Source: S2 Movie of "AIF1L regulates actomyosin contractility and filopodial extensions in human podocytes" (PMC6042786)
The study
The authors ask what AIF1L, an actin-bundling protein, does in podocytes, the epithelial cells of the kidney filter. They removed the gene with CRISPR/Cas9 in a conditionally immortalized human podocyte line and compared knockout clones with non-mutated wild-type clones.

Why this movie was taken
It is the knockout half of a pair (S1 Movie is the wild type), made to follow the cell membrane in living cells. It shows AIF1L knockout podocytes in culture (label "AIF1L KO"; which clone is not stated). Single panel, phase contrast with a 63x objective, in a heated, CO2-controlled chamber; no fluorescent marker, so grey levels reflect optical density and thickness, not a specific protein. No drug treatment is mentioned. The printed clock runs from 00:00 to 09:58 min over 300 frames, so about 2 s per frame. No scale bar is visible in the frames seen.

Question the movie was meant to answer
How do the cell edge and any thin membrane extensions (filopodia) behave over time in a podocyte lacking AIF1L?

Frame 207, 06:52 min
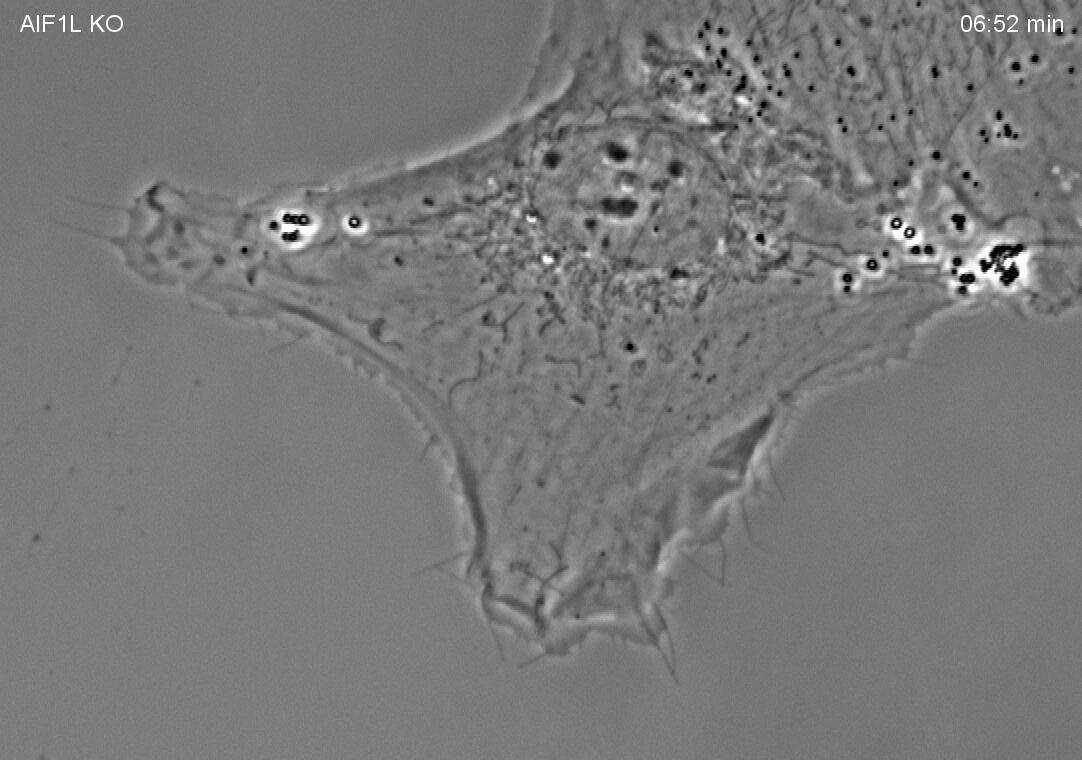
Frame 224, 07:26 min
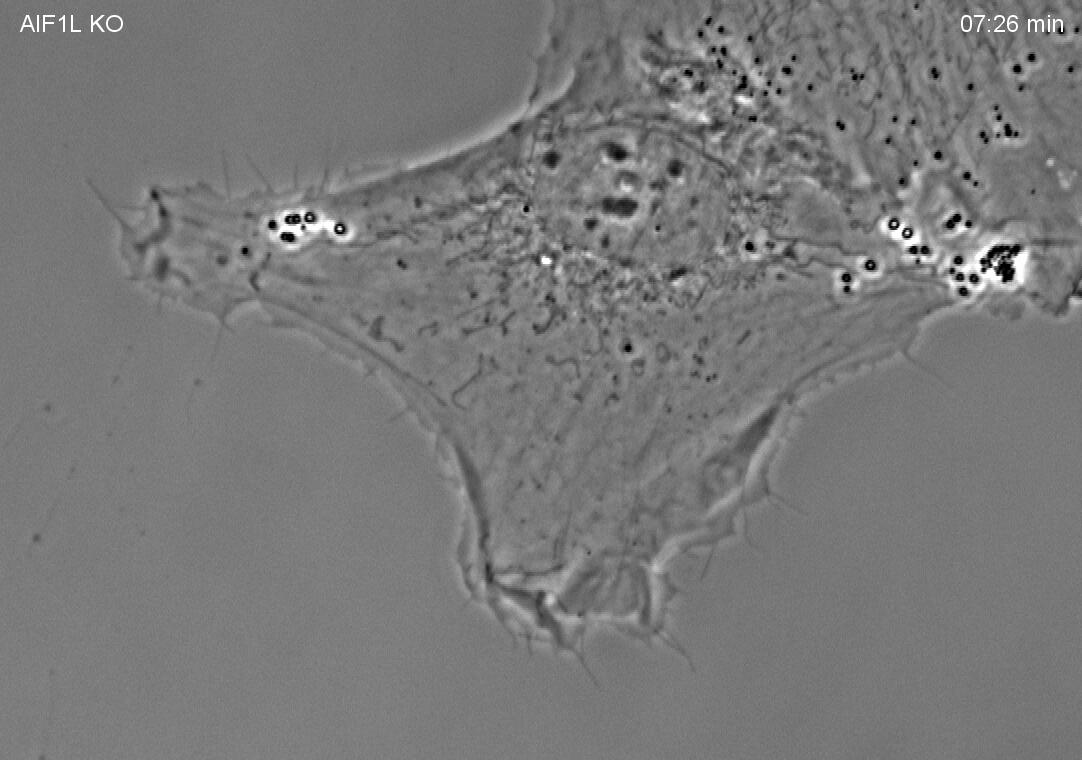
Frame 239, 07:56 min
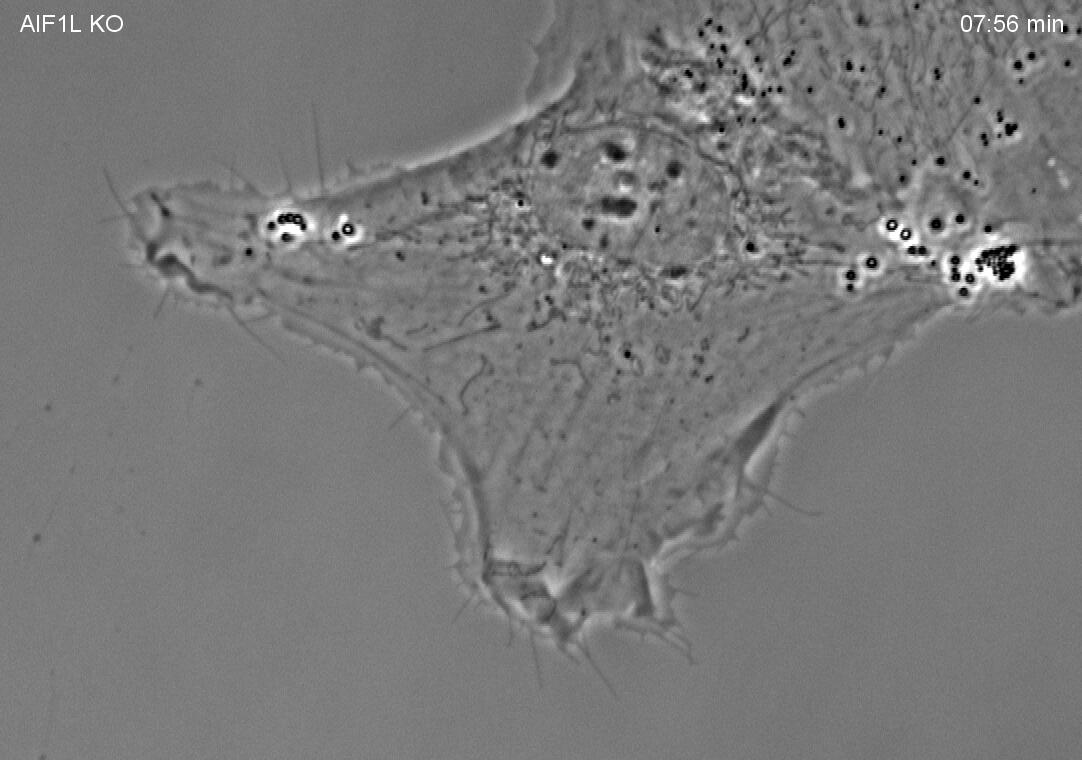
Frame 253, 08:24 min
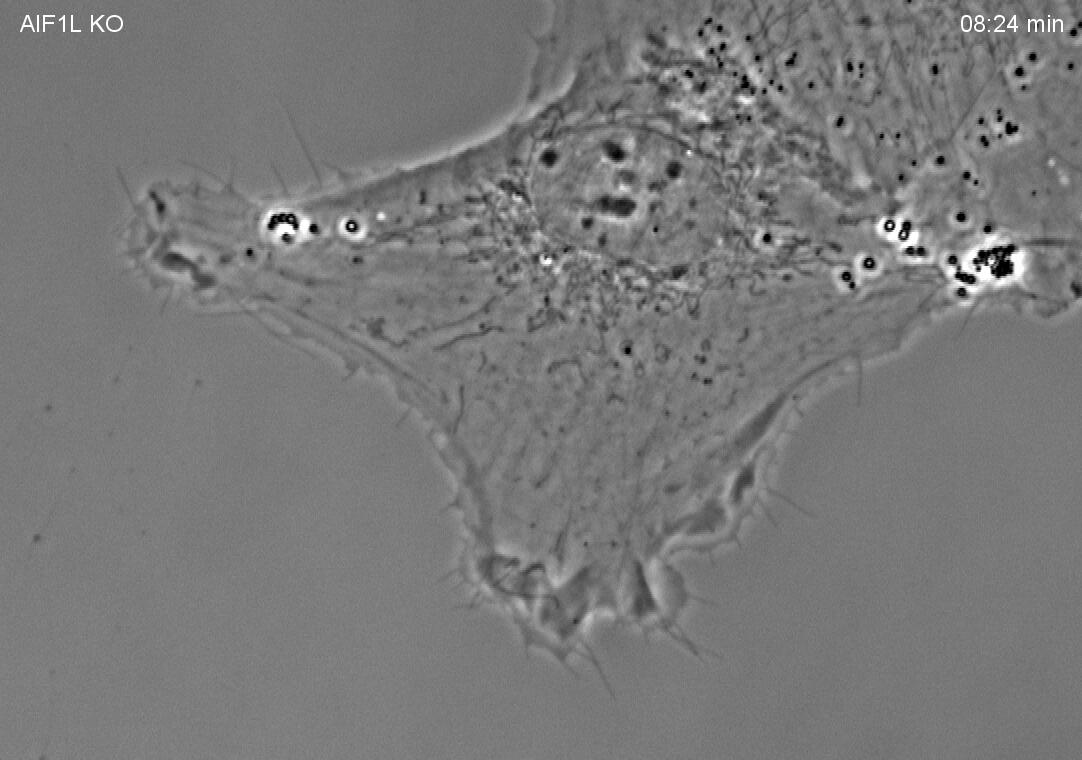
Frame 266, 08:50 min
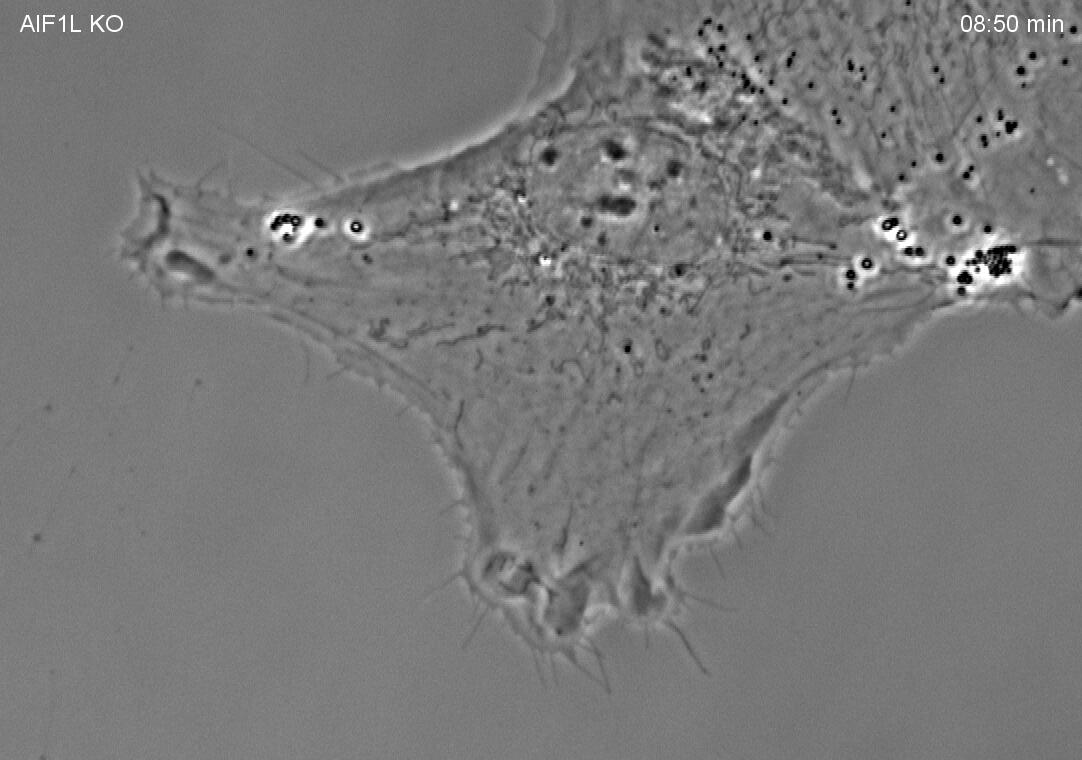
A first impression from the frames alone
A filopodium's base may slide along the concave border toward the lobe before a new spike appears near the original site. In the close-ups a spike stands on this border at about 07:06-07:40. In later frames (07:56, 08:14, 08:24, 08:32, 09:06) the spike's base lies progressively nearer the lobe. From about 09:22 a spike lengthens near where the earlier one stood. The notes describe swinging and growth here, not translation of the base. Established: filopodia can drift sideways with the actin network of a lamellipodium. Inference: actin in the veil outside the contractile arc may flow along the border, and spikes may start at a preferred site. Sampled frames cannot fully exclude several different spikes.

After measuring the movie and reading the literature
Cell spikes slide sideways along the border
The hair-like spikes on this kidney cell's curved edge do slide sideways, but the slide first reported joined two spikes: one swept over and vanished while a short neighbour, already creeping the same way, grew into the long spike seen next.

First, what is missing or went against the reading. Actin flow cannot be seen in phase contrast, so the cause of sliding is untested. The data are one knockout and one wild-type cell, and the knockout tilt result weakens to p = 0.063 if spike B is left out.

The border is the thin veil between the lower lobe and the neighbouring cell. I followed its bright rim in every frame, plotted darkness along it against time, and checked crops. The reader's sequence joins two spikes. Spike A, standing at 07:06-07:40, moves about 2 um toward the lobe, swings over, lies across a short neighbour B at frames 243-244 and is gone by 246. The spike of 08:14-09:06 is B, which lengthens as A touches it. So one spike vanishes and another rises, but the bases are not fixed: 3 of 4 tracked spikes slid 27-73 px, B over 272 s, and one, the late spike C, stayed put. Stage drift is at most 0.4 px.

A single stream along the border does not explain this. A earlier went away from the lobe and passed B in projection while B moved lobeward. Edge texture shows no steady drift, with a measure that recovers injected shifts.

What goes with the motion is lean. Spikes tend to travel the way they tilt, in the knockout (pooled r = 0.61, p = 0.009, 4 tracks) and in the wild type (r = 0.69, p = 0.005, 13 tracks, one of which lost its target); mean lean and motion agree in 10 of 13 wild-type tracks, but 5 of 13 show no positive relation within the track. In the knockout 30-43% of frames disagree for A, C and D, and a moving fold seems to carry A outward. This fits known geometry of oblique bundles in rearward-flowing lamellipodium (PMC7296148), which I infer but have not shown.

In the wild-type movie 6 of 12 valid tracks slid at least 10 px, three each way, so sliding is not peculiar to the knockout here; differences in rate cannot be judged.

Fig 5 shows this cell but magnifies another part of the edge, with a line across the edge rather than along it; the text reports persistence, generation and oscillation. Drift, reversal and fusion of filopodia are already published. What remains new is the cell type and setting. B's growth at contact is one event; the one wild-type tip contact zipped into the edge and left no longer spike. A practical inference: tracking persistence from sparse frames can confuse spikes.

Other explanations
(a) One actin stream along the border toward the lobe (reader's version). For: B, D and late A go that way; negative intercept. Against: A outbound runs opposite to B at the same place, C is fixed, edge texture drifts only -0.07 +/- 0.34 px/frame; that measure recovers injected shifts of 0.3-1.0 px/frame. 0.15 as main cause.
(b) A travelling fold carries the spike. For: A outbound rides a dark fold in f172-192; a WT edge corner travels about 150 px along the rim by eye. Against: B and D slide with no obvious fold. 0.5 for A outbound, 0.15 for B and D.
(c) Only replacement, every base fixed (reader's refuting case). Replacement true at f243-246; fixed bases false for A, B, D.
(d) Stage drift or border reshaping. Drift excluded; reshaping may add to B's late fast phase.
(e) Preferred birth site. B, C and D are first traced at s=374-377, but among about nine births judged by eye over 150 px; not convincing. Undecided.
(f) A fuses with B and feeds its growth. For: growth starts within 2-6 s of contact. Against: 1 event; A may pass at another depth; the 1 WT tip contact (f147) zipped into the edge by f157 with no long spike left. 0.2.

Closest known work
Nearest, opened: PMC7296148. Fibroblast filopodia/actin bundles drift along the edge in phase-contrast circular kymographs; speed follows retrograde flow times tan(tilt) (credited to Oldenbourg 2000); bundles fuse tip-first; folds change their angle. Same: drift, tilt relation, tip contact, folds. Different: podocyte, concave free border, long free spikes, roughly 3-8x slower (0.16 um/s there). Left as new: only the cell type and setting.
Opened: PMC2910478, 'lateral filopodia' in B16F1 cells move along the lamellipodium and merge, with reversals and collisions noted in its introduction.
Opened: PMC8960877, filopodia rotate, sweep and buckle, like A's sweep; it mentions possible lateral sliding.
Abstract only: PMC5651867, Myosin X clusters move laterally before filopodia start.
A podocyte search returned no sliding report in the opening hits.

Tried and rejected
Edge-texture flow found no steady direction; sensitivity checked by injected shifts. Automatic length rejected: control points without spikes reach 40 px at the 95th percentile; replaced by contrast at fixed distance. Left concave KO border and right border below s=240: edge finder jumps between folds, not used, so the KO count comes from one stretch of edge. The tracker joined A to B before f193 and lost the WT corner; both paths were read by eye. Correction: an earlier draft said WT converging spikes touched at f150 and were gone by f155; every-frame crops give f147 and about f157.

